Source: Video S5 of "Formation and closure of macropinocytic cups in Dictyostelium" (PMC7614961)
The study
The authors use lattice light-sheet microscopy, 3D image analysis and a physical model to study how living Dictyostelium amoebae form cups at their surface and take up droplets of medium into vesicles (macropinosomes).

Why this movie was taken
To follow, over the life of cups, where the Scar/WAVE complex is relative to PIP3 domains in the plasma membrane. Scar/WAVE activates the Arp2/3 complex, so it is used as a proxy for sites of dendritic (branched) actin polymerization. The cell is untreated, in simple low-fluorescence medium. Green: GFP-tagged NAP, a Scar/WAVE subunit. Magenta: mCherry-PH-PkgE, a PIP3 reporter marking macropinocytic cup membrane. The figure legend gives the strain as Ax2, the strain table as Ax3. Left: fluorescence, maximum intensity projection. Right: apparently the matching 3D surface rendering, coloured by the same markers. The printed clock runs from 0 to 248 s over 147 frames, about 1.7 s apart. The scale bar length is not stated for the movie.

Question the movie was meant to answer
Where is Scar/WAVE relative to PIP3 domains and cups, and does this change over time?

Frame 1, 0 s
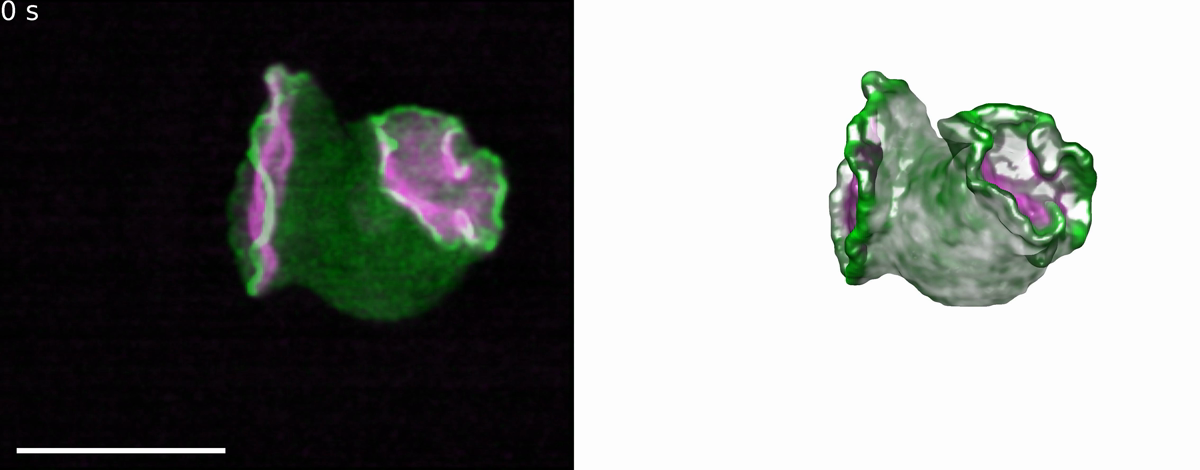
This Dictyostelium amoeba is drinking medium through two large macropinocytic cups at once, on opposite sides of its body. From other work, each cup is organised around a membrane patch of active Ras and PIP3. Scar/WAVE gathers at the patch border and activates Arp2/3, so branched actin pushes out a ring of membrane that becomes the wall and lip. The lip, or membrane deeper inside, then closes and seals off a macropinosome. Axenic strains such as this one make big cups because they lack the RasGAP NF1, which normally restrains Ras.

At this moment both cups are already open and well formed, so their initiation was missed. PH-PkgE lines their concave interiors and is nearly absent from the rest of the cell surface. NAP forms a narrow, almost continuous band along the wavy lips, with a diffuse pool in the cell body that is probably unrecruited cytosolic complex. One cup is seen nearly edge-on; the other opens obliquely and has an inward fold, also edged by NAP. Some apparent overlap of the markers may come from projecting the volume.

Actin nucleation is therefore probably concentrated at the rims. The movie will test whether Scar/WAVE stays there or moves as cups mature and close.

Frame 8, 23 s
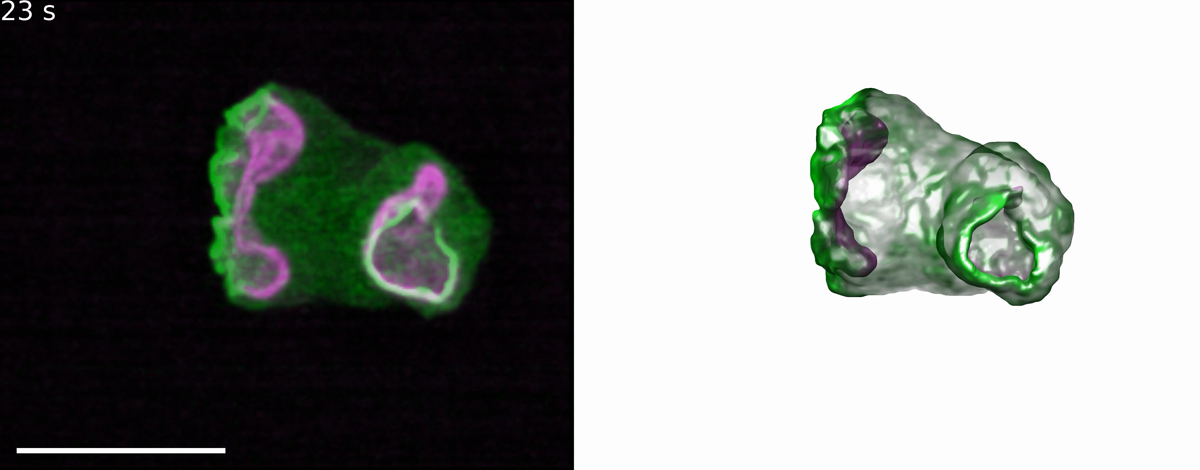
Both cups are moving from open bowls towards closure, and Scar/WAVE stays on their lips as they do so. In the obliquely viewed cup, facing folds of the wall meet between about 6 and 13 s and become the new lip, while the side lobe beyond them loses PH-PkgE and flattens, so the cell gives up part of the original cup. The mouth then contracts, to about half its starting area by 23 s. NAP remains a nearly continuous ring around the narrowing opening, so actin nucleation at the rim probably turns inward rather than switching off. From about 20 s, the lip walls converge at one corner, leaving a PH-PkgE-rich pocket beside the mouth. Its brightness may partly come from membrane seen edge-on, and whether it has sealed is unclear.

In the opposite cup, the PIP3 membrane deepens into two rounded pockets joined by a thinner strip, while NAP marks the ruffled lip outside them and is sparse on the pocket walls. One cup may therefore yield more than one macropinosome. Inward growth with little local Scar/WAVE suggests that membrane tension, pressure or other actin nucleators shape the base.

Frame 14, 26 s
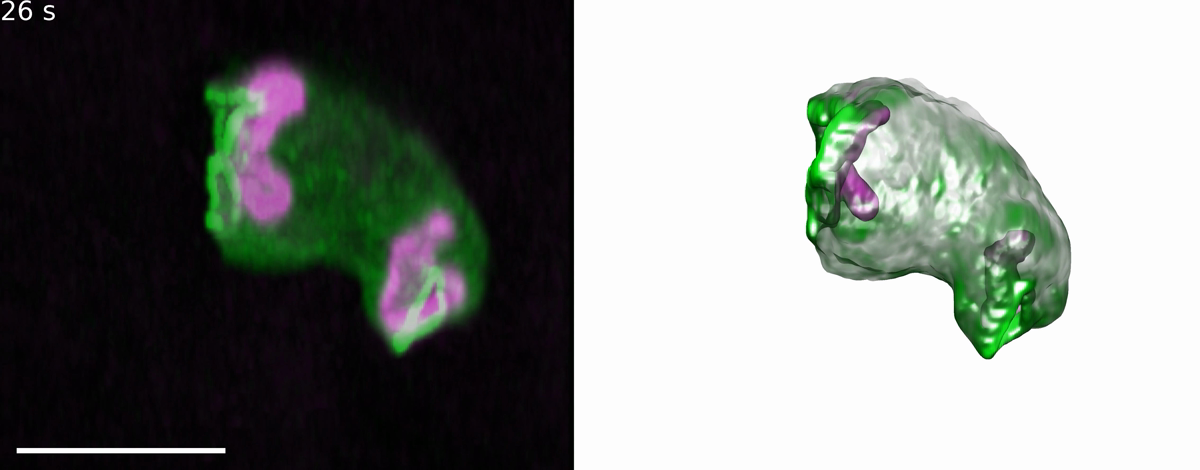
The obliquely viewed cup is closing quickly: by 26 s its mouth has shrunk from a broad rounded opening to a narrow, straight-sided triangle, about a third of its area at 23 s. The clock then stops while the viewpoint rotates, so the later apparent bending of the cell and movement of its cups are not behaviour.

NAP still outlines the whole remaining mouth, while the PH-PkgE-lined chamber is now wider than the opening. The lip has therefore converged over the cup with Scar/WAVE still attached, consistent with branched actin pushing the rim inward; the straight edges may mean that the lip is also under tension.

The turned view places this lip at the protruding end of the cell, with the PIP3 chamber behind it. The small pocket appears continuous with that chamber, so its separation remains unproven. In the opposite cup, NAP strands lie largely outside the PIP3-lined pockets, confirming that some earlier overlap came from projection.

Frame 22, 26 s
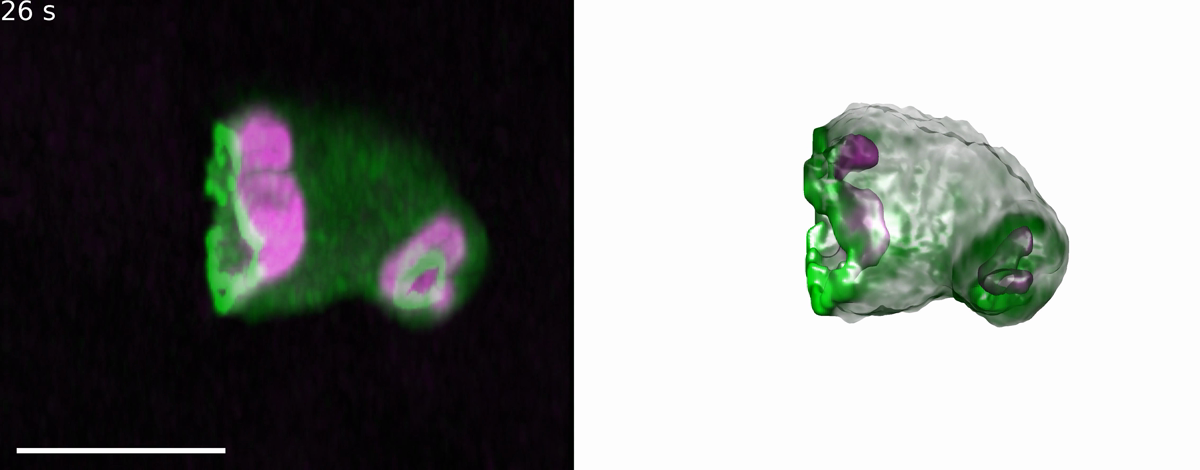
The cell has not moved on in time: the clock stays at 26 s while the viewpoint turns, so the apparent rounding of the body and reshaping of both cups are not behaviour. The new angle does clarify how the cups are built.

In the closing cup, NAP forms a continuous oval collar around a small opening, with PH-PkgE visible through it and extending beyond it on several sides. This supports a wide PIP3 chamber with a constricted, still-open mouth and Scar/WAVE all around its rim. The mouth looked triangular from the earlier angle and looks oval from this one, so its true outline is not settled by either view alone, but it is small and unbroken in both.

In the larger cup, NAP traces a ruffled, looping lip lying mostly outside the PIP3 region, with a stretch between its strands poor in PH-PkgE. The lip may therefore project beyond the PIP3 domain. A thin dark line divides the two lobes. It could be a membrane fold or a gap of cytoplasm between two pockets, and it does not by itself prove that they are separate.

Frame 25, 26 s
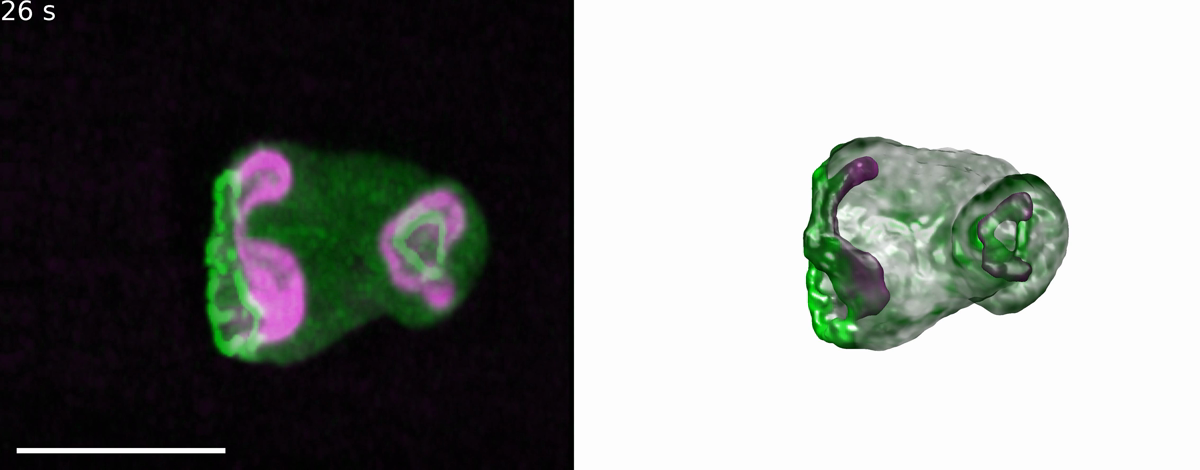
The cell is still held at 26 s while the viewpoint turns, so nothing here is behaviour, but this angle shows better how each cup is built.

In the larger cup, the two PIP3-lined lobes are distinct pockets with cytoplasm between them; the dark line between the lobes at the last angle is this gap seen obliquely. A thin PH-PkgE strip just beneath the NAP-rich lip still joins the lobes, which suggests one PIP3 domain that has sunk into the cell at two places behind a shared rim. NAP stays on the rim and is sparse on the rounded pocket walls, so Scar/WAVE is probably not driving their inward bulging.

The other cup's mouth, nearly face-on, is a rounded triangle completely edged by NAP, so the oval outline at the last angle came from the slant. The PIP3 chamber extends beyond the mouth on most sides but little along one edge, so the lip overhangs it unevenly. The small pocket touches one corner of the mouth, still not provably sealed.

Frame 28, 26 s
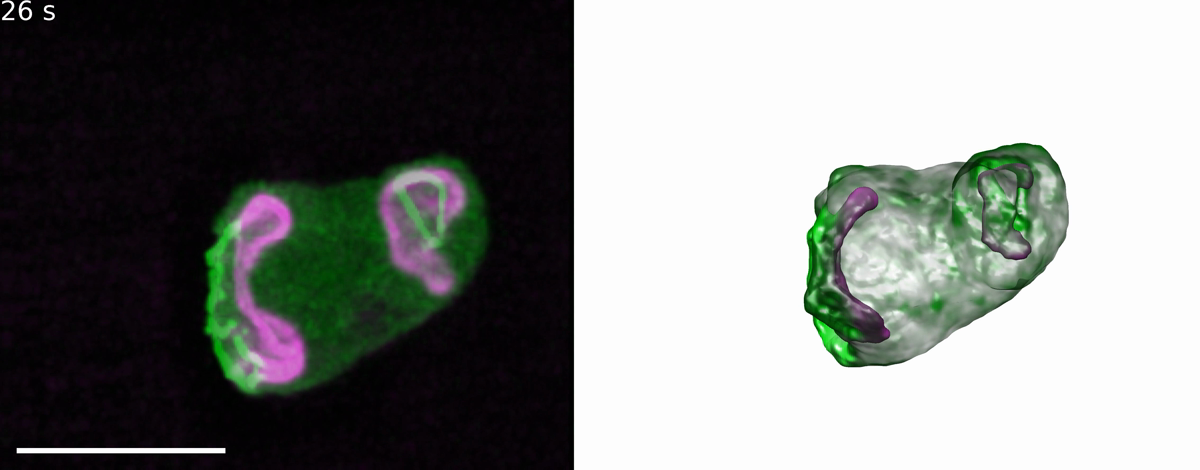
The cell is still held at 26 s while the viewpoint turns, so the apparent slimming of one lobe and tilting of the body are not behaviour. In this view the larger cup looks like a single PIP3 domain: PH-PkgE runs unbroken from one lobe to the other, with a thin middle and deep ends, and cytoplasm bulges outward between them. The lobe that looked broad and rounded now appears narrower, with internal lines suggesting folded walls, so "rounded pocket" partly reflected the viewing angle. NAP stays along the outer lip, mostly separate from this membrane, again placing Scar/WAVE at the rim rather than the base.

In the closing cup, NAP still edges the whole triangular mouth; its brightest overlap with PH-PkgE is probably rim and wall stacked along the line of sight. The PIP3 chamber tapers into the small pocket, which favours an open connection, though projection could hide a seal. A NAP-poor patch in the cytoplasm, without a PIP3 border, may be the nucleus or a vacuole.

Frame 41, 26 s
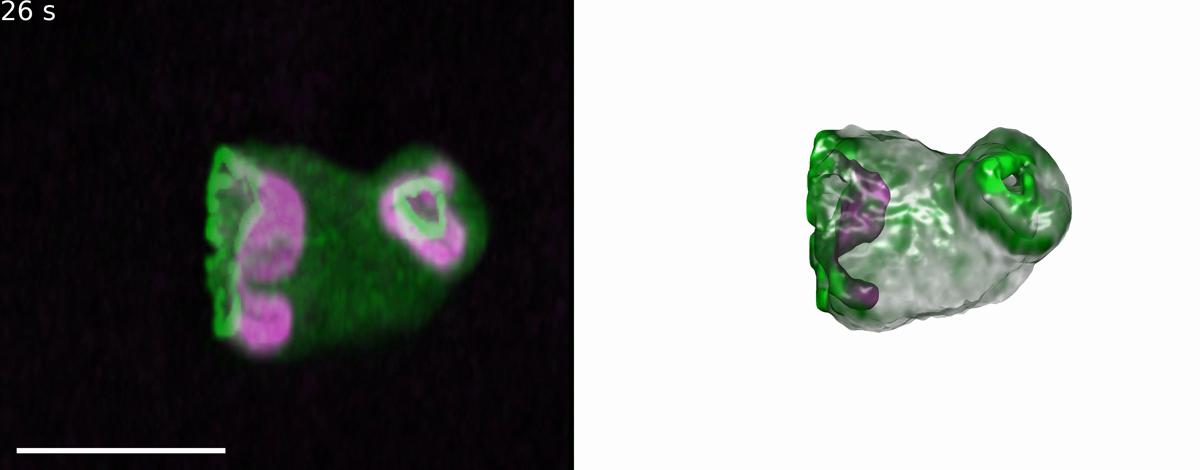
The cell is still held at 26 s while the viewpoint turns, so its apparent shortening and the reshaping of both cups are not behaviour. As the closing cup passes through profile, NAP caps the outermost end of a short projection and PH-PkgE fills the region behind it. This shows more directly that Scar/WAVE sits at the leading lip with the PIP3 chamber beneath. Turned back towards us, the lip is an unbroken collar around a small open mouth; its greater thickness here may partly be blur along the optical axis.

The larger cup passes through a view in which its mouth is a clear hollow between projecting, NAP-rich lip edges, so it is still widely open. Its lobes are unequal: one is a broad, fainter PIP3 sheet, the other smaller and more compact, with a wedge of cytoplasm between them, seen obliquely here. The unbroken band seen from the last angle was largely this curved sheet viewed edge-on. The lobes still share one lip, so division into separate macropinosomes remains unproven.

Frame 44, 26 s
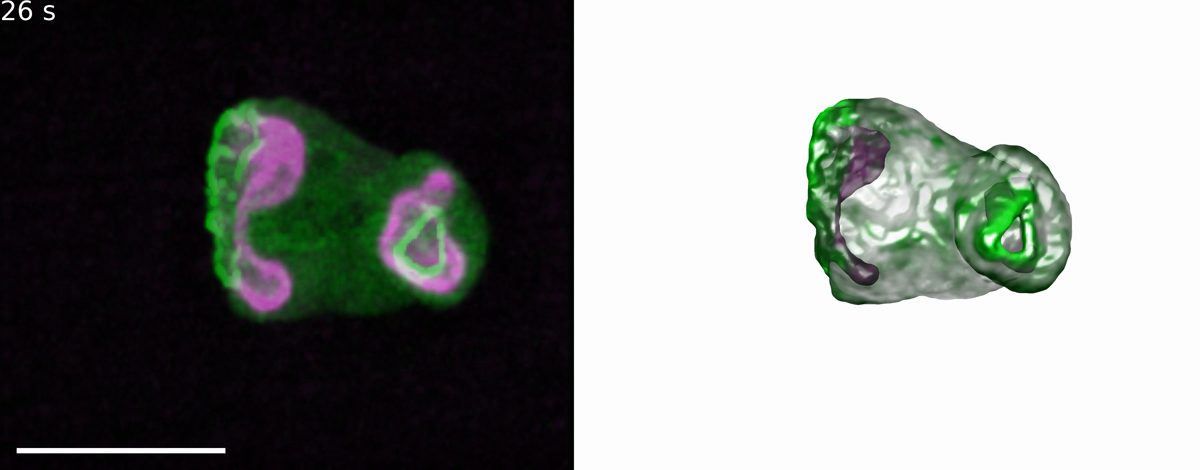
The cell is still held at 26 s while the viewpoint turns, so the widening cytoplasm between the lobes and the apparent growth of the closing cup's mouth are not behaviour.

The larger cup's smaller lobe now shows a bright PH-PkgE outline around a dimmer centre that narrows towards the lip, as expected of a hollow, fluid-filled pocket probably still open to the medium. A thin PH-PkgE strip links it to the broader lobe across a wedge of cytoplasm. NAP remains along the shared lip and scarce on the pocket walls.

In the closing cup, the NAP collar is thinner in this view, supporting blur as part of its earlier thickness. It still encircles the mouth without a gap. The small pocket lies outside one corner, joined to the chamber by PH-PkgE and without a NAP ring of its own; sealing remains unproven.

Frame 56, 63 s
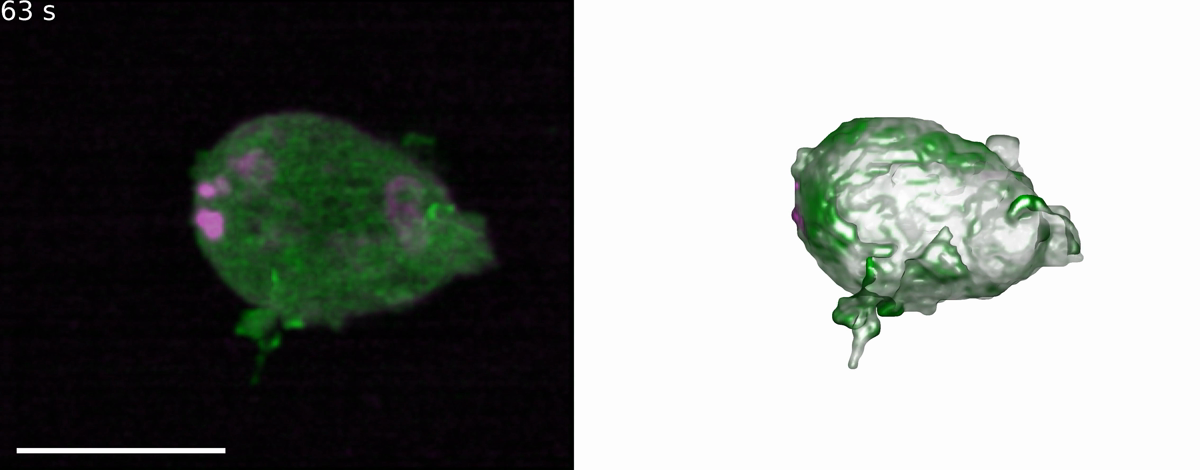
Both cups have finished, probably by sealing into several macropinosomes, and Scar/WAVE left them before PIP3 did. In the closing cup, the NAP collar collapses to a small patch by 30 s and is almost gone by 36 s, while PH-PkgE stays bright; that chamber resolves into adjoining rounded compartments by about 50 s. The larger cup closes later: at 33 s its NAP lip has drawn in to an elongated ring, at 36 s NAP remains as a patch and on a stout protrusion beside the cup, and by 40 s it has left both. Its lobes become ring-outlined, vesicle-like bodies joined in a chain, supporting my guess of more than one macropinosome; without labelled medium, sealing remains inferred.

PH-PkgE fades one compartment at a time: first the two deep pockets of the larger cup (47–50 s), then the rest (53–60 s), as expected if the deep pockets sealed first. By 63 s only faint rings and two bright spots at the cell edge remain, so simple bleaching is unlikely. In other work, macropinosomes keep the PIP3 reporter for some seconds after closing and then lose it (PMC7616836); the spots may be plasma membrane patches.

From about 47 s, NAP brightens in thin protrusions at the cell's flank and tapered end, mostly without PH-PkgE, so Scar/WAVE does not need a PIP3 domain to assemble.

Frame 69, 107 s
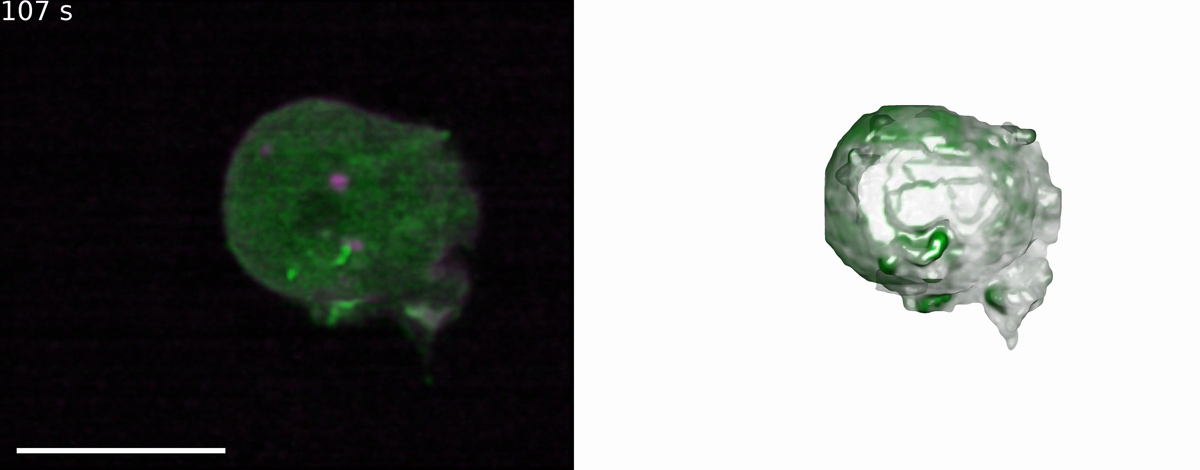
The cell is between large cups: it has largely cleared PIP3 from the earlier macropinosomes and is redeploying Scar/WAVE to small, short-lived protrusions. The faint PH-PkgE rings are lost by about 70 s, while the body rounds up as its tapered end shortens. NAP fades from the flank protrusion present at 63 s, then brightens at other small projections around 94 s, suggesting that the complex is drawn repeatedly from the cytosolic pool.

I called the bright PH-PkgE spots possible plasma membrane patches, but by 87 s one lies well within the outline, and the central spot at 107 s has no counterpart on the rendered near surface. It is probably a small internal vesicle, though a patch on the far side is possible. Another spot, beside a NAP-rich flank protrusion at 70 s, does appear at the surface, but only briefly.

From 94 s, a compact NAP patch grows into a curved ridge, with a small PH-PkgE spot beside it in projection by 100 s. This could be a nascent cup, but no PIP3-lined hollow is visible yet.

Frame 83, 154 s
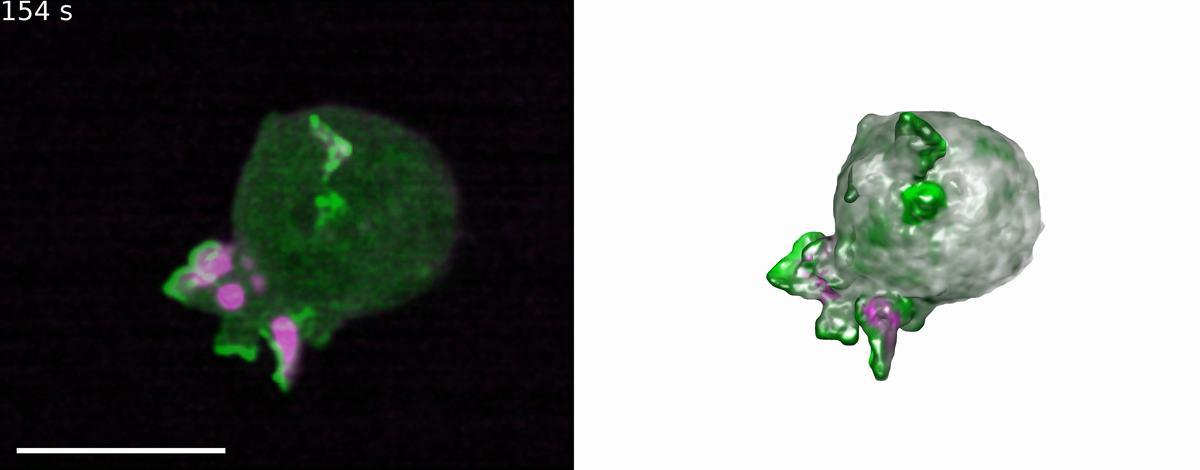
The cell has started a new round of PIP3-rich, cup-like structures, now on small projections clustered on one flank. NAP brightens there at 117–120 s with no PH-PkgE above the rest of the surface; PH-PkgE is detectable on the projections by 124–127 s, and by 137 s two hold compact bright domains edged by NAP. Strong PIP3 thus builds up within about 15 s at sites that already carry Scar/WAVE, although a weak earlier patch could have gone undetected. In other work, new cups also first appear as small PIP3 patches at sites of actin polymerization (PMC7616836).

By 154 s, one domain runs along a tapering projection with NAP on its outer margin and tip. Its neighbour contains several PIP3 bodies, the roundest without a clear NAP border. That could be a small sealed vesicle or a patch seen face-on.

The curved ridge I proposed as a nascent cup had lost its NAP and flattened by 114 s, so it aborted or was only a ruffle. Later NAP-rich ridges on the cell body also start without visible PIP3, but one carries a small PH-PkgE domain by 151–154 s; a knob beside it still has NAP alone.

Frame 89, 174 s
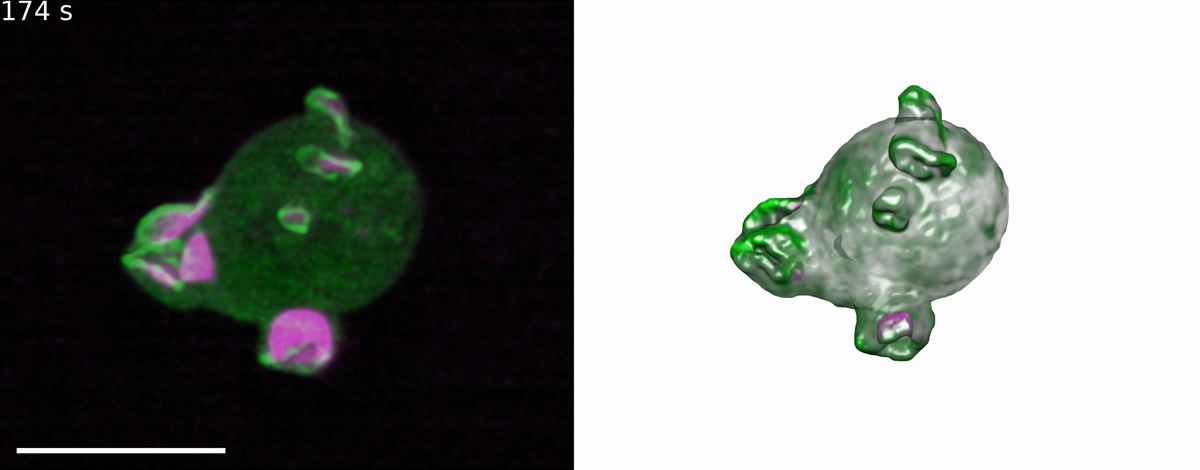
The cell is turning several Scar/WAVE-rich protrusions into cups at once. On the lower flank, the tapering PIP3 projection broadens from about 161 s and by 168 s is a hollow bowl, lined by PH-PkgE with NAP along its lip. This probably reflects a flat lamella curling as branched actin extends its margin around the PIP3 domain. By 174 s the visible opening is smaller, so the lip may be starting to close, although tilting could contribute.

In the neighbouring cluster, the PIP3 bodies give way to one broad domain by 164–168 s, then NAP-rich folds cover its outer end. The round body shrinks to a spot, which fits a vesicle losing PIP3 but does not prove it.

On the cell body, the ridge that already held PIP3 brightens strongly by 164 s, a second NAP-edged domain forms beside it, and the knob gains a weaker one from 157–161 s. Here too, detectable Scar/WAVE precedes strong PIP3. Both ridge domains dim by 174 s, so they are not yet stable cups. A NAP-tipped projection without clear PIP3 instead loses NAP and retracts by 171 s, which shows that Scar/WAVE alone does not guarantee a cup.

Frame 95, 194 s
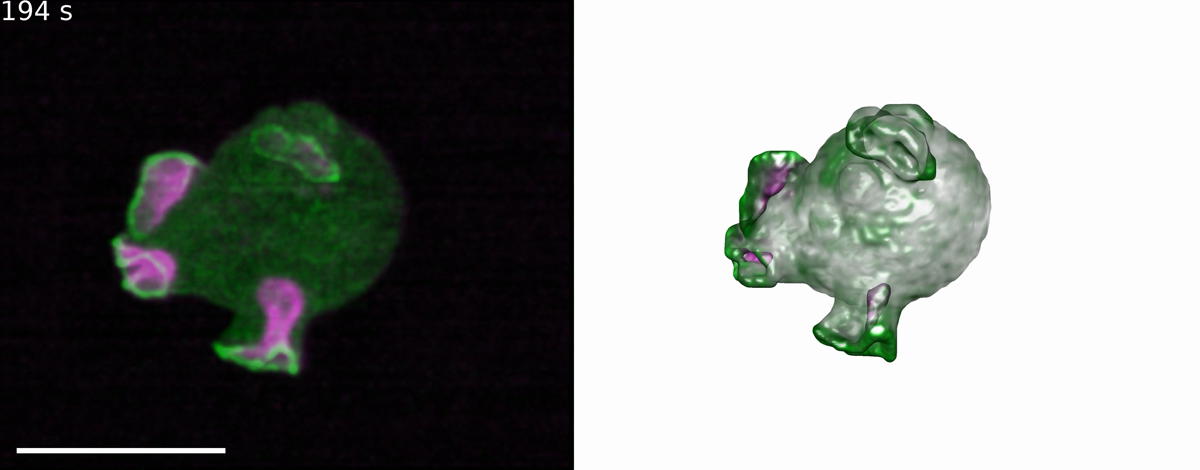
The cell is now sorting its cups: some deepen or probably seal, while others abort. In the flared cup on the lower flank, the broad PIP3 bowl lengthens inward from about 181 s into a rounded pocket, joined to the lip by a narrower neck. NAP stays on the widening lip and is sparse on the pocket, so once again the base probably deepens without local Scar/WAVE. The slot-like mouth still looks open at 194 s.

At the tapered end, a PIP3 wedge lacking a NAP border detaches from the cluster by 184 s, moves into the body and fades by about 191 s. This is probably a sealed macropinosome losing PIP3 to phosphatases. The two domains left outside remain NAP-edged.

The knob loses most of its PIP3 by about 181 s, while its NAP ring lasts until 184 s; it then flattens. The outer projection beside the upper ridge follows the same order: PIP3 falls from 174 s, NAP goes by 188 s, and it rounds up. In these failing structures PIP3 goes first, the reverse of the first cups, so losing PIP3 while NAP persists may accompany abortion. The upper ridge itself dims to about half its PIP3 signal between 188 and 194 s but keeps a NAP rim, so its fate is still open.

